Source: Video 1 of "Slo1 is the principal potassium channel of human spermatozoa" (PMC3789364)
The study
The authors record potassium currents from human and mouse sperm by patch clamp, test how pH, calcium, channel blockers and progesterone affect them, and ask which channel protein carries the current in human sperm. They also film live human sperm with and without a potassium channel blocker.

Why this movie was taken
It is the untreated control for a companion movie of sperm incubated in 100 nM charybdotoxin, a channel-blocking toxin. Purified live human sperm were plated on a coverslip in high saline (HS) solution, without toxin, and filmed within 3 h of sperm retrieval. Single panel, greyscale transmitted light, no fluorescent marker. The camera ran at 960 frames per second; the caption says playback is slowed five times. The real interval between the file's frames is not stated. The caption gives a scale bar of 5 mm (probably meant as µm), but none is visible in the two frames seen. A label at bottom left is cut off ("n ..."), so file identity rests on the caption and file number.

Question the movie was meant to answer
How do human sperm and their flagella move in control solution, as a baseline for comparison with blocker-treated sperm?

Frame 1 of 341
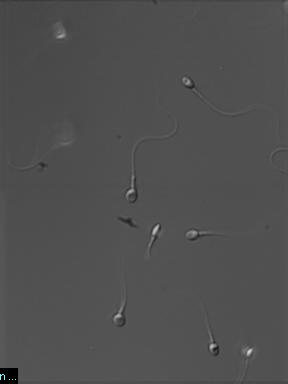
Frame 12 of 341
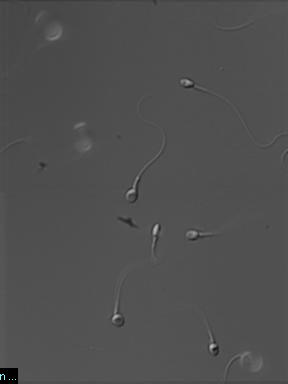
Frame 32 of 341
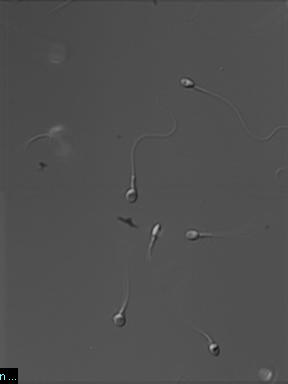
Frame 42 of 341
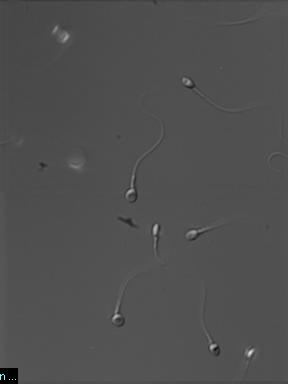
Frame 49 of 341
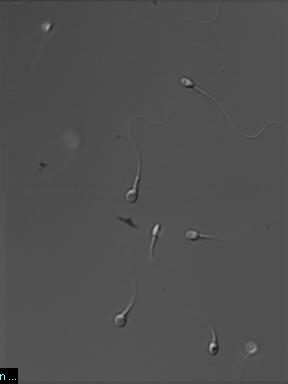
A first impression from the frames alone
Two anchored sperm facing each other stay locked about a quarter-beat apart. Frames: both cells take about 16 file frames per beat. The narrow-headed cell leads by about 3–4 frames for roughly 20 beats, and both lengthen to 17–18 near the end. Meanwhile the central cell (14–15) and the upper-right cell (about 21) slip against them. In several frames (10, 57, 117, 166, 214, 341) the lower-left tail runs up to the other cell's tail and the two look like one continuous curve. Established: nearby flagella can synchronise through fluid alone (PMC4113993). Inference: the offset is neither in-phase nor mirror-opposed and the tails meet nearly tip to tip, so touching or adhering tails are a serious alternative to fluid coupling. Two similar natural beat rates without coupling are less likely, because the pair slows together.

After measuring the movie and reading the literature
Two opposed anchored human sperm beat in lockstep
In the control film one pair of human sperm, stuck down with their tails pointing at each other and overlapping in the image, keeps one beat with a steady timing gap for about 20 beats while most neighbours keep different time; whether the tails touch is unknown.

Contact between the tails cannot be tested in this file: there is one focal plane, the distal tails are faint, and the cells were not moved apart. What follows rests on one pair in one movie.

Sperm swimming close together are known to synchronise. Here two human sperm stuck to glass face each other with tails overlapping in the image. I tracked the angle of each tail behind the head in every frame. The two cells beat every 16.1 and 16.2 frames and hold a phase difference with SD 0.037 cycle for about 20 beats. The narrow cell's head alone shows the same (R 0.977), so the neighbour's tail crossing the measured area is not the cause. Of 15 pairs among six anchored cells, this one is tightly locked, two share a rate loosely, and 12 slip. Long and short beats occur together (r = 0.82; 0.67 without the final slow beats), and shuffling each cell's beats gives phase this tight in at most 1 of 4000 runs.

Two details of the first report change. In image directions the lower-left cell leads by 4.7 frames; the reverse holds only in each cell's own frame. And a third cell also beats every 16.2 frames. It wanders by half a cycle overall, yet stays nearly steady against the lower-left cell for the last two-thirds, with no visible tail overlap. That may be chance or weak fluid coupling, and it speaks against contact as the only route.

Averaging at fixed phases shows the lower-left tail sweeping into the other's hooked tail during part of each beat, when that tail is farthest right, then moving clear. I infer contact or near-contact as somewhat likelier than fluid alone, about 0.45 against 0.40. Fluid coupling is established for separated Volvox flagella. Which cell leads causally is unresolved.

The toxin film appears to show the same field with the narrow cell turned away. Its tail moves at about 11 frames against 17 for its former partner, but its vertical motion still has a 17.6-frame component. Toxin, time and identity are confounded, so this is no test.

The source paper mentions only symmetrical and asymmetrical motility; Figures 8, 10 and 12, opened, do not show it. The nearest opened paper shows synchronous bull sperm joined by the heads. What remains new is a measured facing, anchored human example: a single case of a known phenomenon.

Decisive tests: focal series to see contact, and separation with a pipette.

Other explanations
(a) Coupling through fluid alone, about 0.40. For: established for separately held Volvox flagella with up to 10% rate mismatch (PMC4113993); C's near-steady phase from about frame 117 could be weak fluid coupling. A constant offset is allowed for unequal oscillators (established knowledge). Against: the LL and N tails overlap in projection in part of every beat, so fluid-only coupling is not shown.

(b) Permanent tail-to-tail adhesion, about 0.07. Against: LL's tail is well left of N's visible tail for part of each beat. Out-of-focus ends could still be joined.

(c) Matched natural rates without coupling, about 0.08. A simulation using the spread of rates gives phase this tight in 0.3% of runs for a named pair, 4% for the best of all pairs; that does not include shared jitter. C's match is ordinary by that test (some pair in 58% of runs), so matched rates do occur here.

(d) Shared drift from temperature, light or timing. A weak common drift is possible (LL-UR period correlation), but 12 of 15 pairs slip, so it does not hold phase.

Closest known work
Nearest opened: PMC9591104. Bull sperm joined by their heads show synchronous flagella; in a trio two synchronise and the third is passive. Same: two sperm in synchrony. Differs: bull, swimming, heads joined, no phase statistics in the passages read.

PMC4113993 (opened): held Volvox cells phase-lock through fluid alone; cites Rothschild 1949 on bull sperm. Differs: alga, controlled spacing, no contact.

PMC13031697 (opened): bull sperm bundles, one with an oppositely aligned cell; reports limited synchronisation. Differs: attached heads, no pairwise phase in the passages read.

PMC5908526 (opened): simulated sperm phase-lock; frequency noise breaks it. Differs: a model.

Not opened: PMC5680276 (tethered human sperm, single-cell harmonics) and PMC3973360 (lock and slip in Chlamydomonas), abstracts only.

Left as new: one measured example in human sperm, anchored, facing, with a 0.29-cycle offset. No earlier report found in eight searches of open titles and abstracts.

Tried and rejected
Principal-component rate for LL gave the second harmonic (7.9 frames); neck angle used instead. Contamination of N's signal by LL's tail: rejected by the head-only test. Doubled lines on LL's tail as two tails lying together: rejected, also present in Video 2 with N turned away. A firm three-cell lock: not supported over the whole film, though C's late steady phase leaves weak coupling open. Leader/follower and return of lag to its mean: not resolved. Hertz values not claimed, as the file's frame interval is unknown. LL-LR as a further pair: no lock in either movie.

